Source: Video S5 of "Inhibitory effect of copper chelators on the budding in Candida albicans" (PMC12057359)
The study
The authors screen microbial extracts for small molecules that affect the switch of the fungus C. albicans between budding yeast and filamentous hyphae. They study one hit, SF2768, an isocyanide antibiotic from an actinomycete, by time-lapse microscopy.

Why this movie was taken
It belongs to a set testing SF2768 together with farnesol, a quorum-sensing molecule of C. albicans known to inhibit hyphal growth. By its label, strain JCM1542 was seeded in MOPS-RPMI medium, in which untreated cells form hyphae, and given both SF2768 (0.03 µM) and farnesol (3 µM). Unsure: the companion Video S4 (farnesol 3 µM alone) has the same timing and format, and the frames carry no treatment label, so a swap of the two files cannot be excluded. Single panel, transmitted light (bright-field, 20× objective), grey scale, no fluorescent marker. One image every 15 min, from 0 to 19 h 45 min; the printed clock is hh:mm. No scale bar is given.

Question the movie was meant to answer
How do the cells grow, and in what form, when both compounds are present?

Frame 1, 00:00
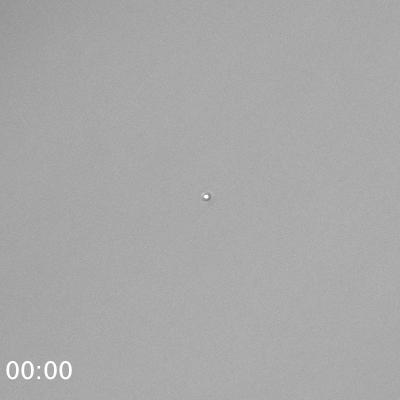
A single *Candida albicans* yeast cell is about to choose between two ways of growing. As a yeast, it sends secretory vesicles to a bud site, grows there only briefly, then expands the bud evenly and separates from it. As a hypha, it keeps growth focused at one tip, extending a parallel-walled tube whose compartments stay joined end to end. In other work, warmth, neutral pH and serum or rich tissue-culture media favour hyphae, partly through Ras1, the adenylyl cyclase Cyr1 and protein kinase A, which activate regulators such as Efg1. Farnesol, which the fungus itself secretes, restrains this pathway, at least partly by inhibiting Cyr1 (PMC6278051). SF2768 is a diisonitrile that chelates copper (PMC13500777). In the companion movie with SF2768 alone, at three times this dose, cells extend long, sparsely branched hyphae and hardly bud. The two compounds should therefore pull in opposite directions, and the movie asks which form wins, provided the file is labelled correctly.

At time zero the cell is a compact, rounded, refractile body with no bud or germ tube resolved, consistent with an unbudded yeast that has not visibly begun polarized growth. The medium around it is empty, so any later cells nearby most likely descend from this founder, unless others drift in.

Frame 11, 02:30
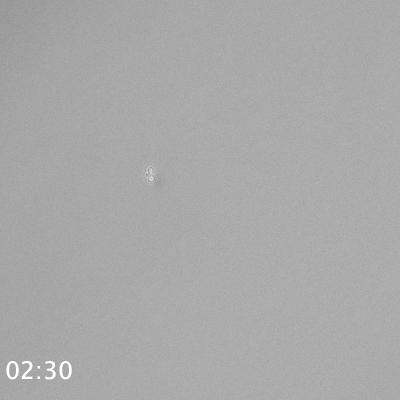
The founder has left its resting state and begun polarized growth, so it is alive and cycling, and the compounds have not blocked emergence. It was a single rounded body at 00:30, showed at most a faint point at 00:45, and carried a distinct small bud-like projection at 01:00. By 01:45 this projection had lengthened into an oval while staying attached to the mother. Underneath, Cdc42 has probably marked one cortical site, where actin cables deliver vesicles carrying wall-building enzymes.

The constriction between the two bodies and the oval outgrowth favour a bud, though not decisively. In the companion file labelled farnesol alone, one cell already carries a tube about four cell diameters long at 02:30. Here the pair spans only about two cell diameters at the same clock time, which means a bud or at most a slow, short filament. However, it is now out of focus, so a tube tilted along the viewing axis would look shortened, and separation could not be seen. The pair also shifts and turns between frames, so it is not firmly anchored to the substrate; this is passive movement, not motility.

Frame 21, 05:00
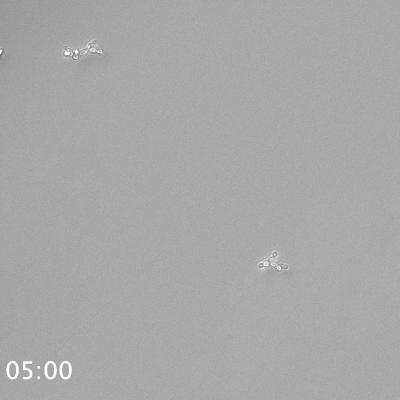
The founder has gone through further rounds of budding, and its daughters have stayed attached, so the compounds are stopping neither growth nor division. By 03:00 a second outgrowth leaves the original pair at an angle. By 05:00 the family is a small branched cluster of roughly five or six rounded to oval bodies, consistent with a cell cycle of about two hours or less. Growth sites have therefore multiplied, whereas a true hypha would have kept extending one dominant tip. The better-focused view favours budding: the arms are short and pinched between cells, with no long parallel-walled tube.

The cluster travels and turns as one unit, so its cells are held together, perhaps by incompletely digested septa or wall adhesins. Slightly elongated members leave short pseudohyphal growth possible.

A second, similarly beaded cluster enters from outside after 04:15, and another body reaches the edge by 05:00. These are arrivals carried by drift, not the founder's visible offspring, so cells in the field can no longer be counted as one lineage.

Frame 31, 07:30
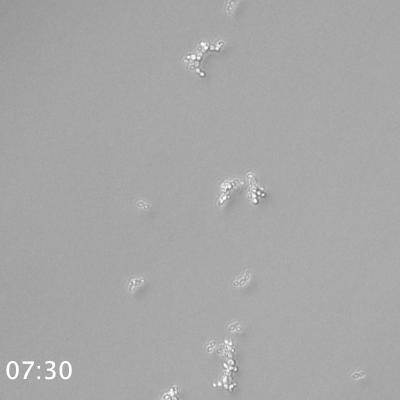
The cells keep proliferating by budding, and tip growth still has not taken over. Nearly every body is round to oval and pinched from its neighbour, and although a few joining cells look longer, no long parallel-walled tube appears after seven and a half hours. Growth is therefore probably still switching to even bud expansion in each cycle.

The founder's family, about eight bodies by then, reached the edge at 05:45 and was gone by 06:00, so the movie now samples a passing population. The larger families hold roughly a dozen or more cells, while small groups of a few cells pass at another focal depth.

Mother and daughter cells stay joined, but apparently only weakly. A two-armed cluster seen at 05:30 seems to become two separate groups by 06:15, and a V-shaped one may have parted by 07:30. Fragmentation at partly digested septa would explain this, though two families lying together could look the same.

Untreated cells in the companion movie bear short hyphae at 06:00 to 07:00, and cells given SF2768 alone bear longer ones. The absence of tubes here therefore means that filamentation is restrained, as expected from farnesol rather than from SF2768, although the file label limits that inference.

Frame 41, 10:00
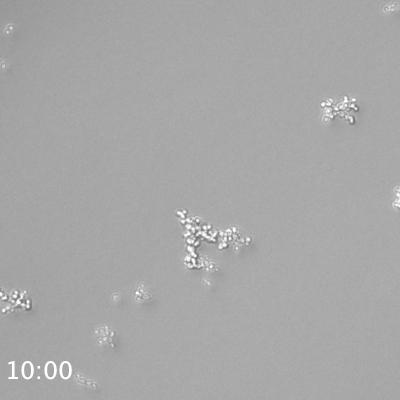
The cells continue to divide as yeast ten hours in, and their families grow by adding buds at many sites rather than extending tips. The freshly arrived in-focus families hold roughly 20 or more rounded cells, pinched at every junction. If each came from a single cell, that would be four to five doublings, in line with the roughly two-hour cycle estimated earlier. No parallel-walled tube is visible; a few longer outlines in the largest cluster could be mother-bud pairs.

These are not the families seen at 07:30. Those drift out by about 08:45, and others enter by 09:15. The large branched cluster, perhaps 50 cells, appears between 09:30 and 10:00, too fast for growth; it is either an older family or several in contact.

The two arms of the V show a clear gap at 08:00, supporting separation. Most other groups travel intact, so septum digestion by enzymes such as the chitinase Cht3 is probably slow or incomplete. Free drifting also suggests little surface adhesion.

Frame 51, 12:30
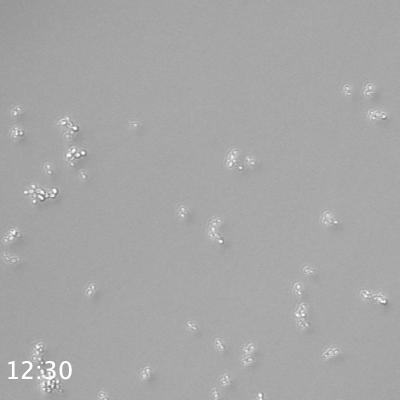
The yeast families are now mostly small, which suggests that daughters are separating more than I allowed at 10:00. The large branched cluster did not break up in view: it turned into a compact mass at 10:15, moved about a quarter of the field width every 15 minutes, and had drifted out by 10:30. The medium-sized families seen then came in behind it. By 12:30 the field holds about 30 separate groups, many of only a few cells and the larger ones with a dozen or more.

At the earlier pace, an intact family founded at time zero should now exceed 30 cells, so many of these are probably fragments. Septum-digesting enzymes such as Cht3 and Eng1 could be freeing daughters, helped by shear as groups drift and turn; in other work, yeast lacking Cht3 stay joined in chains and clumps (PMC12446338). Late or slow founders, or sorting of groups by size in the moving medium, could also explain the change.

Cells still look rounded and pinched at their junctions, with no parallel-walled tube, although many groups are too defocused to exclude short filaments. Drift prevents this extra crowding from serving as a growth rate.

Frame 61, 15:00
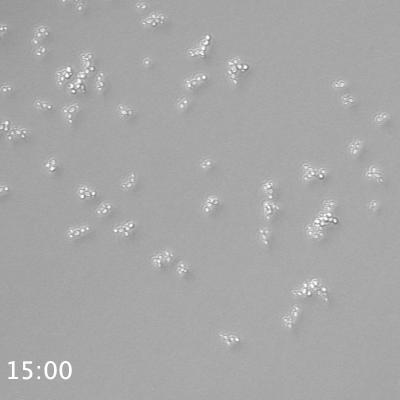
The yeast programme is still holding at fifteen hours, and no escape into hyphal growth is visible. Many groups come into better focus between 13:45 and 14:30, and their cells are clearly round to oval and constricted at each junction. This makes the short filaments I could not exclude at 12:30 less likely. A string of cells seen at 13:15 is beaded rather than tubular. Restraint has therefore outlasted several cell cycles, so new buds probably still fail to sustain polarized tip growth. Acidification could also favour yeast, but the MOPS buffer should limit it.

Family size has not clearly risen. Groups of two to four cells pass alongside others of about 20, and the roughly 40 to 45 groups at 15:00 are still mostly small. Continued division balanced by daughter release would fit, but drift replaces the groups too quickly to follow a separation or measure growth. Cells remain refractile, with no obvious lysis, which argues against widespread killing.

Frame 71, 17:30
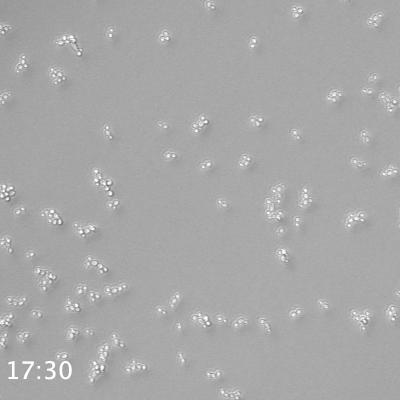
Yeast growth still dominates, but not every cell shares it equally. At 16:15 a large, sharply focused family drifts in, its two lobes joined at a narrow waist and fringed with short chains of distinctly longer cells. Their bright bodies are about 1.9 times as long as wide, against about 1.3 to 1.4 in the other families. These cells are pinched at their junctions, so they look pseudohyphal-like rather than hyphal; in other work, constrictions mark pseudohyphae and parallel sides mark hyphae (PMC3873432). Their buds probably stayed polarized somewhat longer before expanding evenly, and incomplete septum digestion could have kept them attached. The family is already half across the lower edge at 16:30 and gone by 16:45, so its origin and fate are unknown. It qualifies my 15:00 note: limited elongation does occur, though no parallel-walled tube is visible.

A different large mass at 16:45 forms when two ordinary rounded families, separate at 16:30, drift together. They look like two bodies again at 17:00, so large size here can mean contact rather than growth.

Most other groups remain small, often two to six rounded cells, and roughly 70 occupy the field at 17:30. Division with daughter release fits, but no separation can be followed and drift still supplies new groups. The cells remain refractile, without obvious lysis.

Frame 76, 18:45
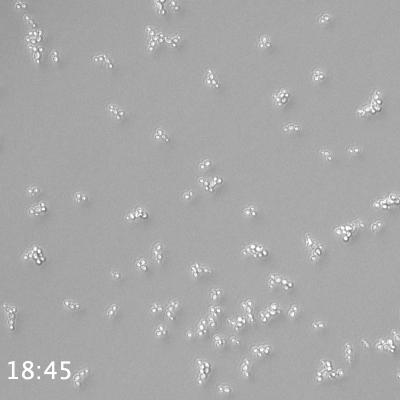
The families remain in yeast growth and hold together while they drift. Two can probably be followed through the whole interval: a bent one with a beaded tail and a compact one of about a dozen cells. Over 75 minutes neither visibly sheds a daughter or puts out a tube, so cell separation seems slow or intermittent, with mother-daughter joins holding through this much drift. Neither clearly enlarges, but turning hides cells and the interval is shorter than the estimated two-hour cycle, so division cannot be judged.

Contacts between families look weaker. Several line up by 18:15, crowd into an apparently single mass at 18:30, and appear as separate groups again by 18:45. Different focal depths could mimic contact, but no lasting aggregation follows, arguing against strong adhesin-driven flocculation. This weakens my use of large clusters and their partings, including the 07:30 and 10:00 V, as evidence of growth or septum digestion.

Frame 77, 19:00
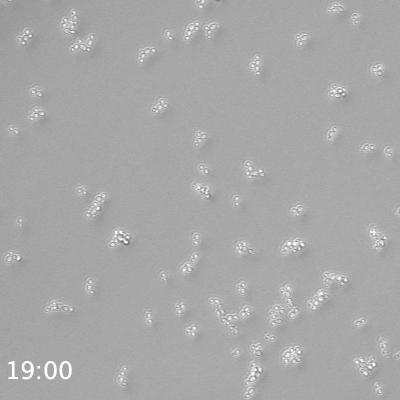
The cells show no visible change in growth programme in these 15 minutes: they remain rounded, budding yeast, pinched at their junctions, with no parallel-walled tube. The bent family with a beaded tail, already at the edge at 18:45, has drifted out. The compact one of about a dozen cells can probably still be followed, and so can a bent row next to it and a two-lobed family nearer the edge, which keeps its narrow waist. None clearly sheds a daughter, so mother-daughter joins, probably incompletely digested septa, still hold while the families drift and turn.

Family size cannot be read as growth here. A short row of cells near the lower edge may have become a fuller cluster of about 15, but fifteen minutes is far below the estimated cycle, so turning to reveal hidden cells, or a different family, is more likely. Neighbouring families meet and shift position without merging into lasting clumps, which again suggests weak adhesion. Softer focus at this time limits judgement of individual buds, but no widespread lysis is apparent.

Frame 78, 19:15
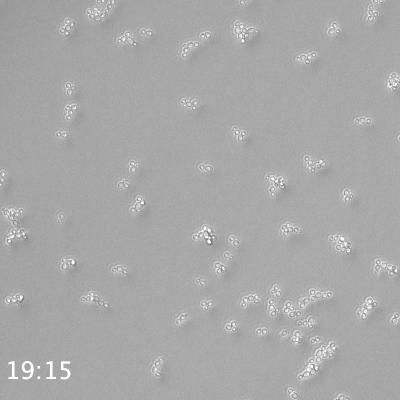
The cells are still growing as budding yeast, and their families again touch and part without fusing. Sharper focus removes the limit I noted at 19:00: most members are rounded bodies with a distinct outline, constricted at each junction, and no parallel-walled tube appears, even in the longer rows. New buds are therefore probably still leaving tip growth early.

A two-lobed family and its elongated neighbour, almost touching end to end at 19:00, can probably be followed to positions well apart, each largely intact. Nearby, a long bent string is no longer recognizable as one chain, and short groups with gaps lie where it should have drifted. Separate families losing contact is the simplest reading, although shear breaking a weak septum remains possible. Meanwhile, two larger groups now abut near the lower edge.

These exchanges within 15 minutes again point to weak adhesion between families, while mother-daughter joins mostly hold. No lysis is evident, and division cannot be scored over so short an interval.

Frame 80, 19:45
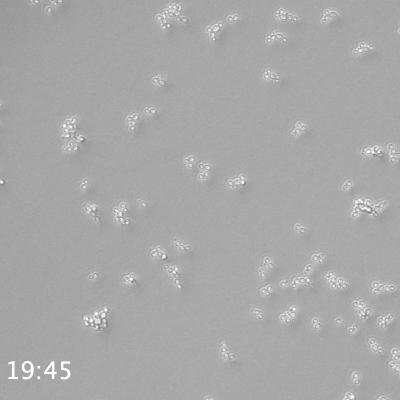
The cells end the movie still growing as budding yeast. At 19:45 their families consist of rounded to oval cells, pinched at the junctions, and none bears a parallel-walled tube. New buds therefore probably still end tip growth early and expand evenly, nearly twenty hours into a hypha-inducing medium.

Mother-daughter joins survive this drift: a family with a short beaded tail can probably be followed across the half hour without losing its tail. A compact family of about 20 refractile cells, which entered by 19:30, keeps its outline to the end. The two groups abutting at 19:15 still touch at a changed angle at 19:30, but cannot be identified confidently afterwards, so I cannot tell whether they parted.

Overall, the cells proliferated, with limited pseudohyphal-like elongation and no visible hyphae. Untreated cells in the companion movie also make abundant yeast by this time, but alongside hyphae, and cells given a higher dose of SF2768 alone are still long hyphae with few buds. The telling result is therefore that hyphae never appeared and budding was not blocked. This fits farnesol outweighing SF2768, but a dose of SF2768 too low to act, or swapped files, would look the same. Drift still prevents a reliable growth rate.

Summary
*C. albicans* chooses between even bud expansion, which makes yeast, and sustained tip growth, which makes hyphae. Here the cells stayed on the yeast side throughout. The founder, unbudded at 00:00, carried a distinct bud by 01:00. By 05:00 it had become a branched family of about six cells, suggesting a cycle of about two hours or less. It had drifted out by 06:00, so later frames sample a passing population rather than one lineage.

At 07:30 and 10:00 the families were larger, all pinched at their junctions. From 12:30 many were small, which suggests daughter release, though drift could also explain it. One family with elongated, pseudohyphal-like cells passed at 16:15 to 16:30. Families touched and parted around 16:45 and 18:30 without lasting aggregation. At 19:45 the cells were still rounded and budding, with no visible tube or obvious lysis. Probably, polarized growth began in each cycle but ended early, as expected if the Ras1-Cyr1-protein kinase A pathway stayed restrained; no signalling was observed.

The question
The movie answers the question partly. The form is clear: cells grow as budding yeast in attached families, with no visible hyphae, shown best at 07:30, 15:00, 18:45 and 19:45, and only limited elongation at 16:15. Proliferation is also clear from 00:00 to 05:00, so growth is not fully arrested. Its later rate is not measurable, because families drift in and out and turn.

The companion movies sharpen this. SF2768 alone, at three times the dose, keeps cells as long, sparsely branched hyphae, and buds appear along them after washout. Untreated cells make hyphae first and abundant yeast later, so the early absence of hyphae is more telling than late yeast. The file labelled farnesol alone shows a few short tubes and constricted chains, then yeast that cover the field by about 13:00. The compounds thus pull in opposite directions, and here the farnesol-like outcome prevails. Because both farnesol files end as yeast, this holds for form even if they were swapped. Whether farnesol overrides SF2768 is not shown: no movie has SF2768 alone at 0.03 µM, which may be too little to act.

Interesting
First, daughters stay joined through hours of drift, yet families remain mostly small after 12:30. Septum digestion may be slow but eventually complete. I am moderately sure of the attachment, but unsure about later release. Trapping single families in microfluidic chambers, with chitin staining and a Cht3 or Eng1 reporter, would test this.

Second, the family at 16:15 had cells about 1.9 times as long as wide, against 1.3 to 1.4 in its neighbours. Some cells may sit nearer the threshold for sustained polarity. The elongation is real, but confidence in what it means is low: it was one family, seen in two frames. Measuring length-to-width ratios across many tracked lineages, alongside a hyphal reporter such as HWP1-GFP, would show whether this is lasting heterogeneity.

Third, families here drift freely, whereas filamentous cells given SF2768 alone stay in place and most early groups in the farnesol-labelled file do too. Adhesion to the substrate, and between families, seems weak. Hypha-associated adhesins such as Als3 and Hwp1 may be poorly expressed; this cause is a guess, and flow in this well could differ. Wash-off assays and adhesin transcript measurements, with untreated and single-compound controls at matched doses and flow, would test it.

